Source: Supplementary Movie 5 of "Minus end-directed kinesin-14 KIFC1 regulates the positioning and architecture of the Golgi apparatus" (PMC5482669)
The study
The authors express whole KIFC1 or pieces of it (tail, stalk, motor domain) fused to EGFP in cultured human HEK293T cells, and also deplete KIFC1, to test what each part of the protein does in relation to the Golgi.

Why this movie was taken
It is one of a set of live recordings, one per construct, used to compare where each fusion protein sits and how it moves. Here the cells were transfected with the coiled-coil stalk alone (amino acids 143-310) fused to EGFP and imaged about 24 h later at 37°C. Green is the fusion protein, so brightness reflects how much each cell expresses; there is no Golgi or nuclear marker. Single panel, confocal microscope, 63x oil objective, 1 s per frame for 60 s, played at 15 frames per second. No clock or scale bar is printed.

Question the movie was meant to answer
Where in the cells is the stalk-EGFP protein, and does its distribution or movement change over one minute?

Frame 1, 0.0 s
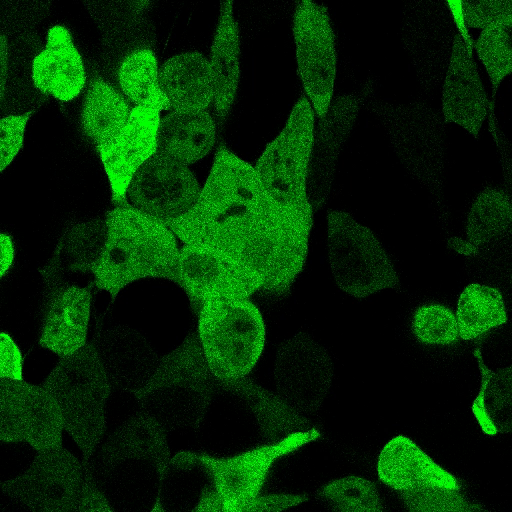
These HEK293T cells are making the coiled-coil stalk of KIFC1, cut away from the parts that normally give the motor its grip. In the whole kinesin-14, the C-terminal motor domain walks toward microtubule minus ends, the N-terminal tail supplies a second microtubule-binding site and nuclear import signals, and the stalk pairs two chains into a dimer. Many minus ends in interphase cells lie near the centrosome and Golgi, so the recording tests whether the stalk alone can find a structure there or move along a track.

At the start, stalk-EGFP behaves mostly like a soluble protein: it fills cell bodies and thin processes, with no filament network and no consistent juxtanuclear ribbon. One cell beside the large unlabelled gap has a brighter curved streak, perhaps a local accumulation or a membrane fold. Expression differs widely between neighbours, as expected when cells take up different plasmid doses. In several cells a rounded, probably nuclear region is dimmer than the surrounding cytoplasm, suggesting partial exclusion; elsewhere no boundary shows. The sharp dark pockets exclude the protein and could be nucleoli, vacuoles or large organelles, which cannot be separated without a marker. Some cells are rounded, but their cell-cycle state is unknown.

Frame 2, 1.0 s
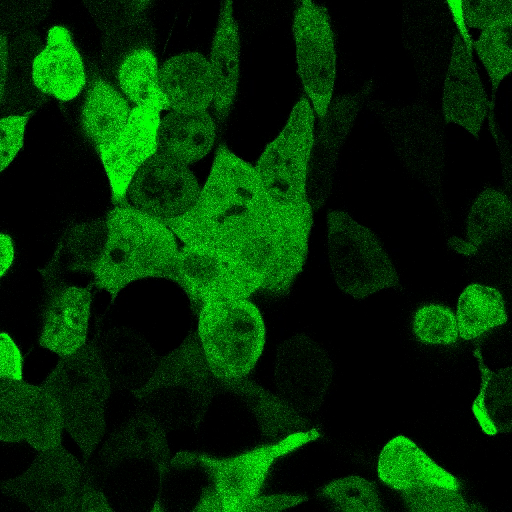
The stalk-EGFP distribution does not visibly change over this second: expression differences between cells, the dimmer probable nuclei and the diffuse cytoplasmic fill all persist, and the fine grain that differs between frames is no more than detector noise. An unchanging pattern does not mean the protein is immobile. A soluble dimer of this size would probably diffuse several micrometres in a second, and exchange within an evenly filled cytoplasm leaves no trace without bleaching or photoactivation.

The dark pockets in the large central cells keep their places and outlines, so they are stable structures that the stalk does not fill even though it surrounds them. The bright streak in the cell beside the unlabelled gap also holds its place at nearly twice the signal of its cell, curving around one side of a small dark pocket. That would fit stalk-EGFP collected along the surface of a compartment or in a membrane fold, but the signal alone cannot say which.

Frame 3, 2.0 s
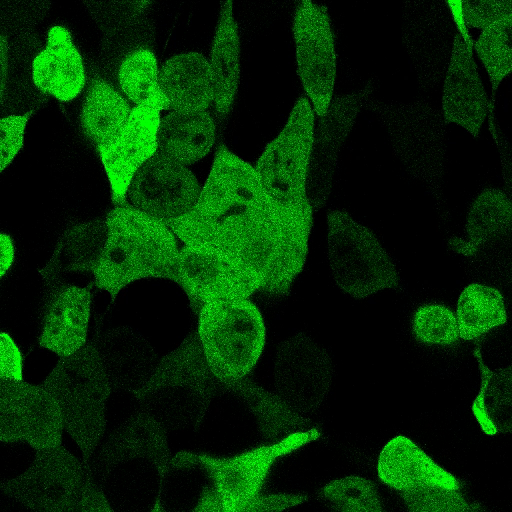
The stalk-EGFP stays diffuse, with no new puncta, filaments or juxtanuclear build-up, so two seconds in there is still no sign that the coiled coil alone gathers on a structure or moves along a track. This fits a protein lacking both microtubule-binding ends, though weak or brief binding would be hidden under such a bright soluble pool.

The structures that exclude the protein are equally steady. In the tapered central cell, a narrow slit lies above the lower pocket, and the elongated pocket in its large neighbour keeps its size and place, so apparent changes in their edges are within the noise and give no sign of organelles remodelling. The bright streak beside the unlabelled gap keeps its excess over the cell around it, which a rapidly passing vesicle would be unlikely to do. At the far side, a small two-part lobe adjoins a dim cell throughout these seconds, probably a bleb or protrusion of that cell or a fragment pressed against it.

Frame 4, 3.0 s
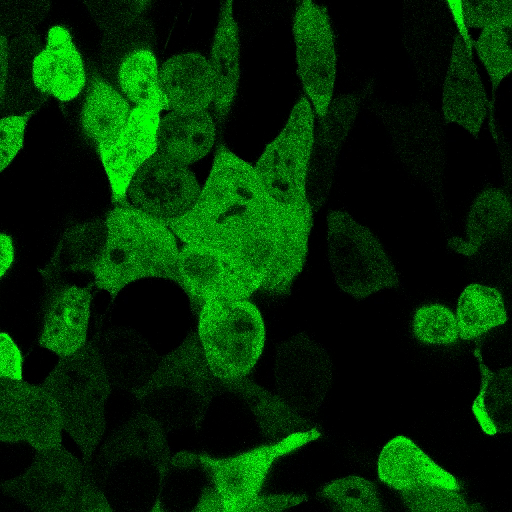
The stalk-EGFP keeps its diffuse distribution for a third second, with no puncta, tracks or juxtanuclear build-up, so the coiled coil still shows no detectable targeting or transport. The dark pockets in the central cells stay in place and change only slightly in sharpness.

Their setting offers a clue to their identity. In the tapered cell, and in the round cell below the cluster, the pockets lie inside a rounded, slightly dimmer area that is probably the nucleus. Nucleoli, dense with RNA and protein, would probably admit less stalk-EGFP and leave such holes, although vacuoles remain possible without a marker.

If so, some stalk protein is inside these nuclei. One chain with EGFP is roughly 46 kDa, near the soft limit for passive passage through nuclear pores, whereas a dimer of about 92 kDa would enter slowly. Monomer leakage, or entry when the nuclear envelope re-forms after mitosis, could explain the partial and variable nuclear signal.

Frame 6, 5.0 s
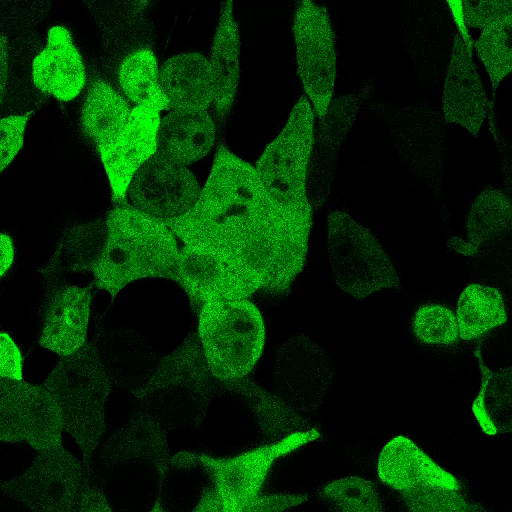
The stalk-EGFP stays soluble-looking through five seconds: no puncta, tracks or juxtanuclear accumulation appear, and each cell keeps its own expression level. Slow or weak binding could still be missed, but nothing resembles directed transport. The pockets in the large central cell keep their size, and the narrow gap beside this cell does not widen, so neither organelles nor cell contacts are visibly remodelling.

The dim round cell above the gap differs from its neighbours. Its centre holds an irregular, lobed cluster with about half the stalk signal of the cytoplasm, rather than one or two compact pockets, and the protein is about as bright within the cluster's open side as in the outer cytoplasm, so no nuclear step is apparent. Condensed chromosomes after nuclear envelope breakdown would probably look like this; chromosomes in early prometaphase often form a rosette (PMC5832872). If the cell is mitotic, the stalk lights up no spindle or asters there. A DNA marker would be needed, because clustered vesicles could also exclude the protein.

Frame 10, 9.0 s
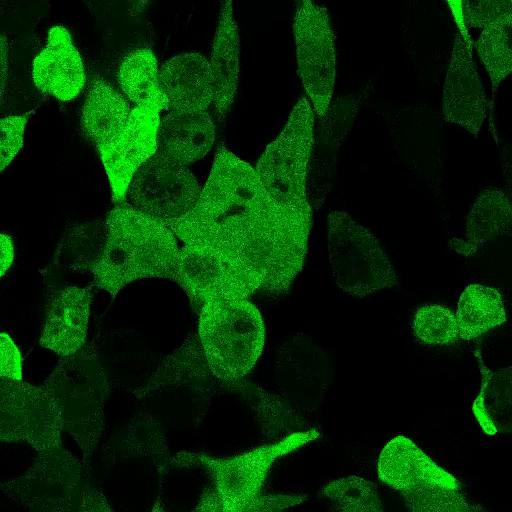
The stalk-EGFP still fills the cells as a soluble pool through nine seconds, with no new puncta, tracks or juxtanuclear build-up, so the coiled coil shows no visible targeting. The elongated pocket in the large central cell keeps its position and size. A fixed shape over seconds suits a nucleolus, but a static vacuole would look the same.

In the dim round cell, the stalk-poor cluster stays in the same central region at about half the cytoplasmic signal. Freely moving vesicles would probably rearrange more, so this favours an anchored mass, compatible with condensed chromosomes, without proving it.

The brightest cell in the upper cluster has many small holes through its body, including one close to its margin. Mitochondria or vesicles probably displace the soluble protein there, which suggests that the stalk surrounds these organelles without coating them strongly enough to stand out.

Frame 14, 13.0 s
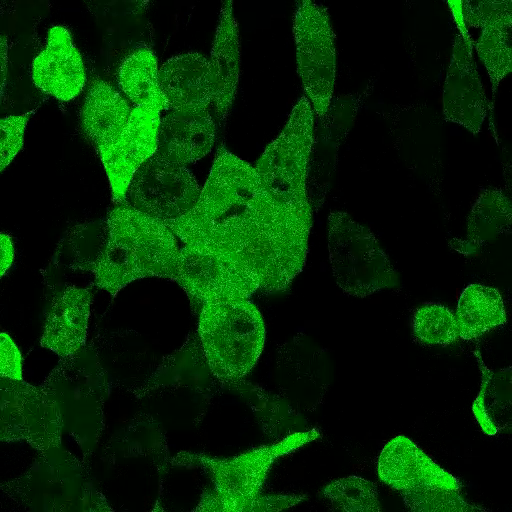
The stalk-EGFP remains a diffuse pool through 13 s, with no new puncta, tracks or juxtanuclear build-up. The unequal levels across the probable nuclear boundaries also persist: in the round cell below the cluster, the brightest part of the cytoplasmic rim still has nearly twice the signal of the interior, which holds the same pockets. Free diffusion within one compartment should smooth out a difference over a few micrometres in seconds, so a barrier probably maintains it. The nuclear envelope is the likely one, with slow passage of the stalk dimer through its pores, although binding or excluded volume could contribute.

The dim round cell's stalk-poor cluster keeps its contrast and place. In the brightest cell of the upper cluster, however, a second hole appears from about 10 to 13 s beside the one at its margin, toward the cell's tapered end. A vesicle or other small organelle probably shifts through the cytoplasm there and displaces soluble stalk as it goes.

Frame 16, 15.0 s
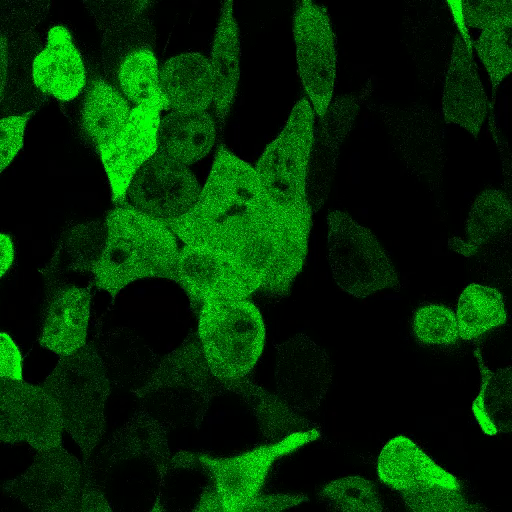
The stalk-EGFP stays a diffuse pool through 15 s, with no puncta, tracks or juxtanuclear build-up, and no cell visibly gains or loses signal.

In the dim round cell, the irregular areas poor in stalk protein are in the same central region, compatible with an anchored mass of condensed chromosomes. Fine detail sharpens across all cells at once at 15 s, as video encoding would cause, so the crisper look is not biological.

The elongated pocket in the large central cell has a lobed outline with a narrower middle, which could be joined nucleoli or touching vacuoles, and its overall size matches earlier frames. In the cell above the gap, dim arcs beside the round pocket probably mark membranes or organelles that displace the soluble stalk. The bright curved streak beside the gap keeps its contrast. In the brightest upper cell, the newer hole near the margin remains distinct, so the rearrangement that began at about 10 s is not a single-frame flicker.

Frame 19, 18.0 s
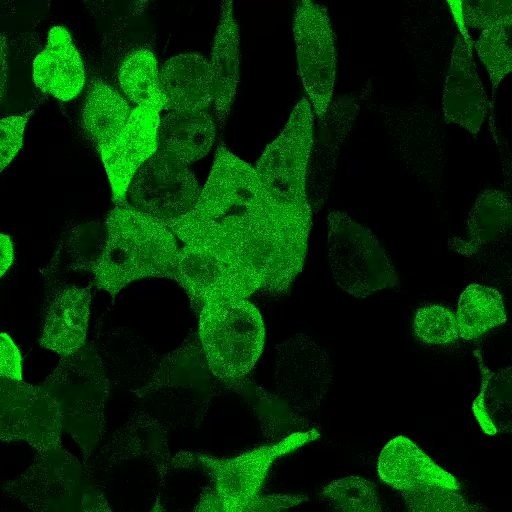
The stalk-EGFP remains a diffuse pool through 18 s, with no new puncta, tracks or juxtanuclear build-up, so the coiled coil alone still shows no visible targeting or transport.

The curved bright streak in the cell beside the gap has kept the same place and contrast since the start. Freely diffusing protein could not hold a local excess that long in open cytoplasm, so something must maintain it. Stalk protein could be bound or trapped there. Alternatively, a groove in the nuclear envelope could carry brighter cytoplasm into a dimmer nucleus, which would need no binding at all. A nuclear or membrane marker would be needed to decide.

The arcs beside the round pocket and the lobed outline of the elongated pocket are less crisp in single frames but keep their contrast and size, so both are probably real structures that exclude the stalk.

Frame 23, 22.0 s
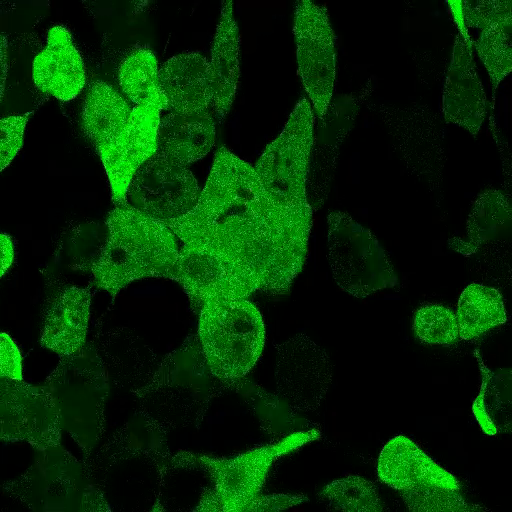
The stalk-EGFP remains a diffuse pool through 22 s, with no new puncta, tracks or juxtanuclear build-up and no obvious loss of brightness. The coiled coil still shows no sign of targeting or transport.

Neighbouring cells continue to partition the protein differently. In the lower part of the central cluster, an oval, probably nuclear area has only about 60% of the signal of the cytoplasm around it. The large central cell shows no such step around its two pockets, so if these are nucleoli, the stalk must be nearly level across that nuclear envelope. More time for slow entry since the last division could explain this, but so could pockets that are cytoplasmic vacuoles.

In the tapered cell, the slit above the lower pocket persists in the same place. It is therefore a lasting structure that excludes the stalk, and its position inside the slightly dimmer oval fits one of several nucleoli.

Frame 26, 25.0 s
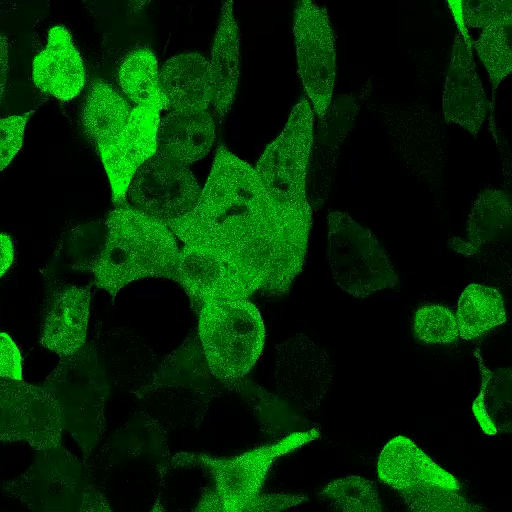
The stalk-EGFP remains a soluble-looking pool through 25 s, with no puncta, tracks or juxtanuclear build-up, so the coiled coil still shows no targeting or transport.

In the central cluster, an oval area poorer in stalk protein lies beyond the two pockets, toward the cluster's lower edge. It has been present since the start, with about 70% of the signal beside it. It is probably a nucleus that partly excludes the protein. If it belongs to the same cell as the pockets, they would lie outside that nucleus and more likely be vacuoles; if it belongs to an overlapping neighbour, they could still be nucleoli. My 22 s reading assumed one clearly bounded cell, which the signal does not establish.

Beside the dimmer oval nucleus lower in the cluster, two small holes keep their places, as they have since the start. Vesicles or mitochondria lying there probably displace the stalk, without visible movement.

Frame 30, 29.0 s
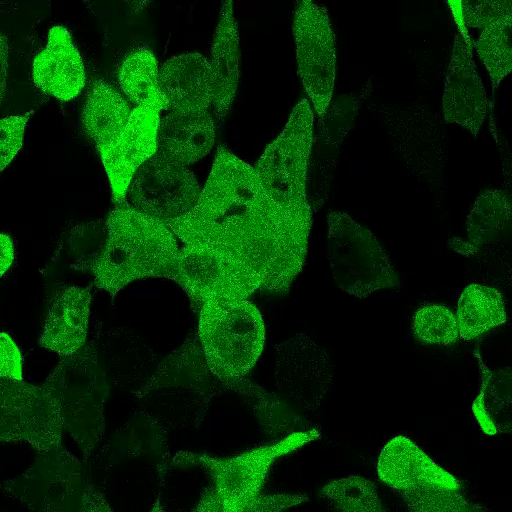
The stalk-EGFP remains a soluble-looking pool through 29 s, with no new puncta, tracks or juxtanuclear build-up, so the coiled coil still shows no targeting or transport.

The two small holes beside the dimmer oval nucleus stay fixed through this interval, although the fainter one is barely above the noise at 29 s. Organelles held in place, such as mitochondria or vesicles, would displace the stalk in this way. In the brightest upper cell, by contrast, the hole that appeared near the margin at about 13 s fades between 22 and 28 s while its neighbour persists. An organelle there probably shifts back or leaves the optical section, so small organelles move in some cells while the stalk fills the space around them.

In the cell beside the gap, the bright curved streak persists as a hook. A lasting fold or local accumulation still fits better than a passing vesicle, without showing that the stalk binds there.

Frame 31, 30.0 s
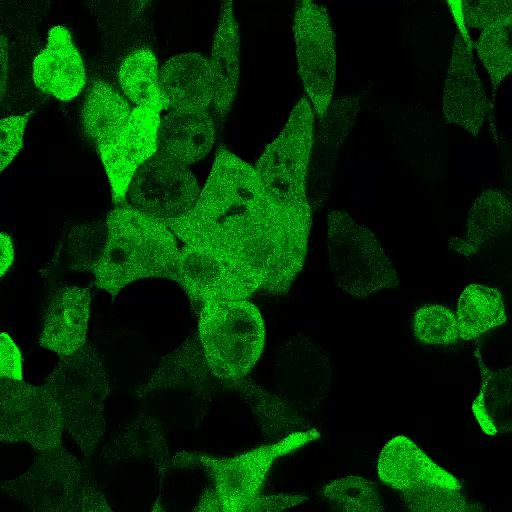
The stalk-EGFP remains a soluble-looking pool halfway through the recording, with no puncta, tracks or juxtanuclear build-up, so the coiled coil still shows no targeting or transport.

The brightest cell in the upper cluster again shows many small holes through its cytoplasm, which fits soluble stalk surrounding mitochondria or vesicles without visibly coating them. The dim round cell's irregular stalk-poor cluster is unchanged in shape, depth and place after half a minute. Fine detail sharpens across most cells together, as it did at 15 s, so video encoding hides small structures in between.

The larger pockets stay in place. In the tapered cell, the lower pocket and the slits above it lie in one slightly dimmer oval, which fits nucleoli within a nucleus. The hooked streak beside the gap keeps its place and most of its excess signal, so there is no sign that bound stalk is released.

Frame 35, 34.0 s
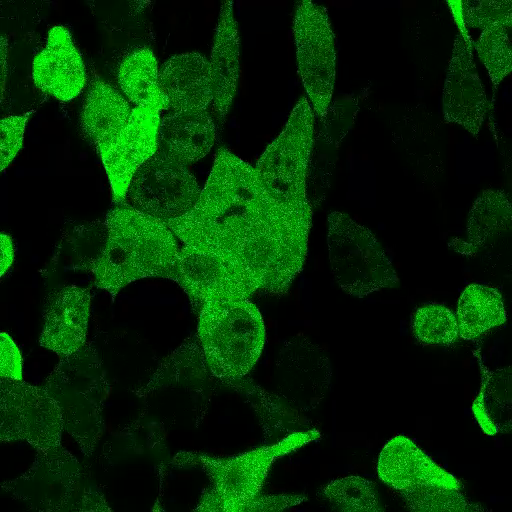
The stalk-EGFP remains a soluble-looking pool through 34 s, with no new puncta, tracks or juxtanuclear build-up, so the coiled coil still shows no visible targeting or transport.

In the tapered cell, the slits and the lower pocket still share one oval whose stalk signal is a little over 10% below that of the cytoplasm. It fits several nucleoli within one nucleus that only partly excludes the stalk, although vacuoles remain possible without a marker. The dim oval beyond the large central cell's two pockets also persists with a larger deficit of about 30%, so neighbouring probable nuclei admit the stalk to different degrees. Which of the overlapping cells owns this oval is still unclear.

The curved streak beside the gap remains in the same place and at the same contrast, so a stable fold or a maintained local accumulation still fits.

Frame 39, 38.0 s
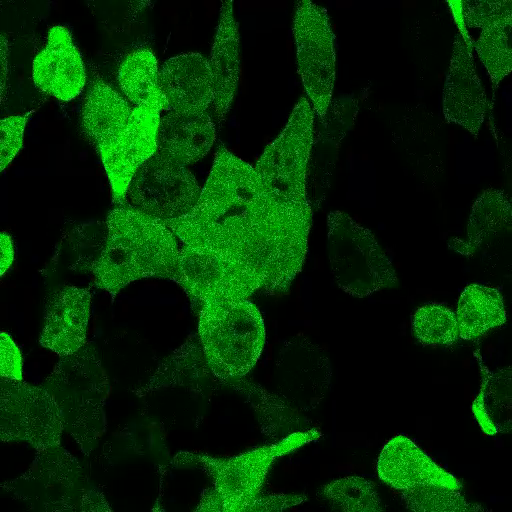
The stalk-EGFP remains a soluble-looking pool through 38 s, with no new puncta, tracks or juxtanuclear build-up, so the isolated coiled coil still shows no visible targeting or transport.

In the cell above the gap, the stalk-poor arcs beside the round pocket are still in the place where I saw them at 15 s. They are a lasting structure, perhaps a nuclear edge with the pocket as a nucleolus, or membranes around a vacuole. The stalk is displaced there rather than enriched, so the arcs give no sign of binding.

The small holes beside the dim oval nucleus also hold their positions, which fits organelles staying there rather than crossing the section. The tapered cell's oval and its pockets are unchanged, so a nucleus that partly excludes the stalk remains the best reading, though provisional without a DNA marker.

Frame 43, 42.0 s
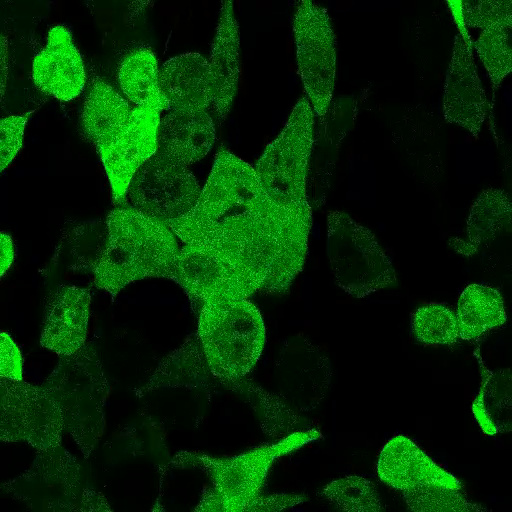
The stalk-EGFP remains a soluble-looking pool through 42 s, with no new puncta, tracks or juxtanuclear build-up, so the coiled coil alone still shows no visible targeting or transport.

In the tapered cell, the oval boundary still curves around the same slits and lower pocket. Its persistence supports the reading of one nucleus that partly excludes the stalk and holds several nucleoli, although a DNA marker would be needed to settle it. The dim oval lower in the central cluster also holds a darker spot inside it, with roughly three quarters of that oval's signal, which has been there from the start and is probably a nucleolus. The two small holes beside that oval remain in place, so they give no evidence of organelle movement.

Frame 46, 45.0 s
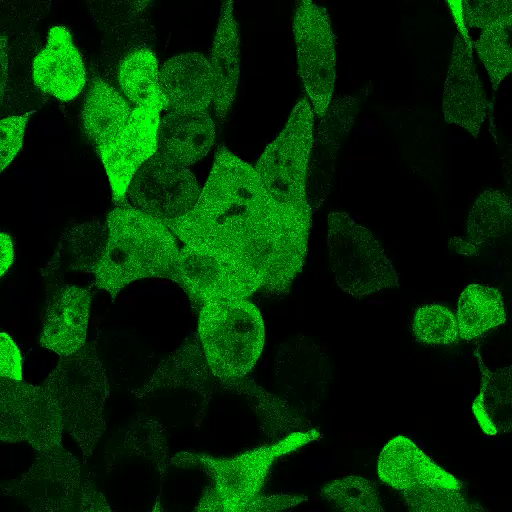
The stalk-EGFP remains a soluble-looking pool through 45 s, with no new puncta, tracks or juxtanuclear build-up, so the coiled coil alone still shows no visible targeting or transport.

In the brightest cell of the upper cluster, a hole near the margin becomes a single rounder and darker spot by 45 s. A vesicle or vacuole has probably come more fully into the optical section, where it displaces soluble stalk.

In the large central cell, the elongated pocket has a lobed outline and the same size as before. Although fine detail sharpens across most cells at 45 s, as at 15 and 30 s, these lobes are its lasting shape, which suits joined nucleoli but also touching vacuoles. In the tapered cell, the slit above the lower pocket resolves into small separate holes, which fits several nucleoli of different sizes. The faint oval beyond the central cell's pockets persists, probably a nucleus whose owner remains uncertain.

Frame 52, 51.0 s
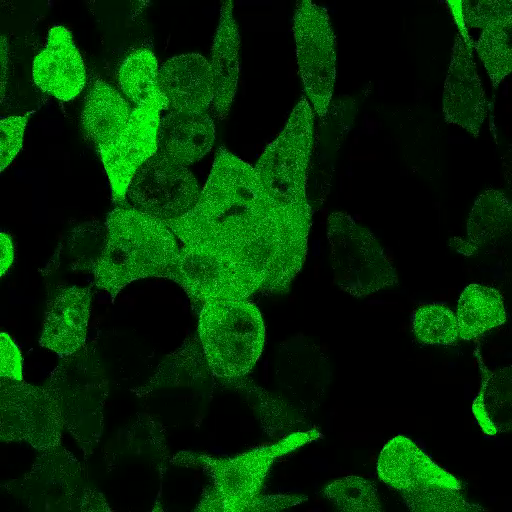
The stalk-EGFP remains a soluble-looking pool through 51 s, with no new puncta, tracks or juxtanuclear build-up, but an organelle that excludes it is moving. In the brightest cell of the upper cluster, the round dark hole near the margin shifts between 46 and 51 s by about half its own diameter toward the cell's tapered end. It is probably a vesicle or vacuole, carried by a motor or jostled by the cytoplasm; nothing shows that the stalk moves it. Stalk protein refills the space behind it, as a freely diffusing pool would.

Partial exclusion from probable nuclei also continues. In the tapered cell, the oval around the slits and lower pocket persists, as does the dim oval beyond the large central cell's pockets. The elongated pocket in that cell keeps its size and lobed outline, so it is not reshaping. The hooked streak beside the gap is still in place, again fitting a stable fold or local accumulation.

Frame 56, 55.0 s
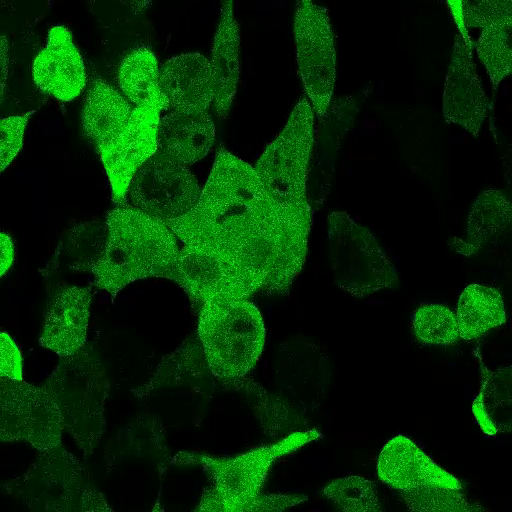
The stalk-EGFP remains a soluble-looking pool through 55 s, with no new puncta, tracks or juxtanuclear build-up. The round hole in the brightest upper cell continues toward the tapered end and reaches the cell margin by about 53 to 55 s. It has moved by roughly its own diameter since 46 s, and its former place has filled to the level of the cytoplasm around it. A vesicle approaching the membrane is possible, but no fusion is visible.

The dim oval beyond the large central cell's pockets persists, again fitting a nucleus that partly excludes the protein. Beside the other dim oval, lower in the cluster, the same two small holes remain where they were, so organelles there stay put while the one in the bright cell moves.

In the round cell below the cluster, the rim still has nearly twice the signal of the interior, so stalk protein has not visibly evened out across the probable nuclear envelope.

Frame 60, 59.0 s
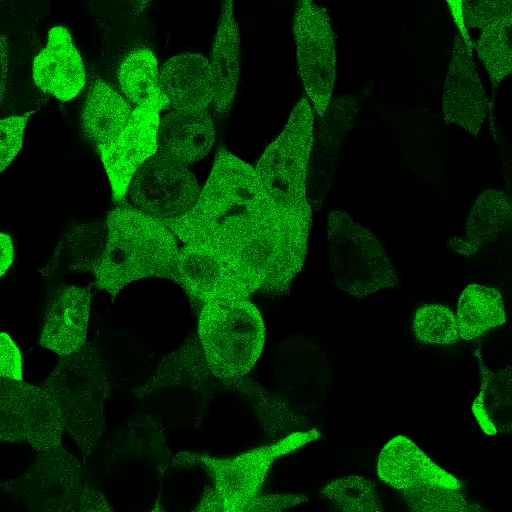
The stalk-EGFP ends the recording as it began, a soluble-looking pool with no new puncta, tracks or juxtanuclear build-up, so over one minute the isolated coiled coil shows neither visible targeting nor transport. That fits a fragment without either microtubule-binding end. It does not rule out Golgi contact, because there is no Golgi marker and a bright soluble pool would hide a small bound fraction.

In the round cell below the cluster, the rim still stands at nearly twice the dimmer interior, so a minute is too short for visible equalizing across its probable nuclear envelope. In the tapered cell, the oval and its separate holes persist, again fitting nucleoli in a nucleus that partly excludes the stalk. The hooked streak beside the gap is in its original place, so it is a stable fold or local accumulation rather than moving cargo, although binding there remains untested. In the brightest upper cell, the displaced hole stays near the margin, probably an organelle that has paused there.

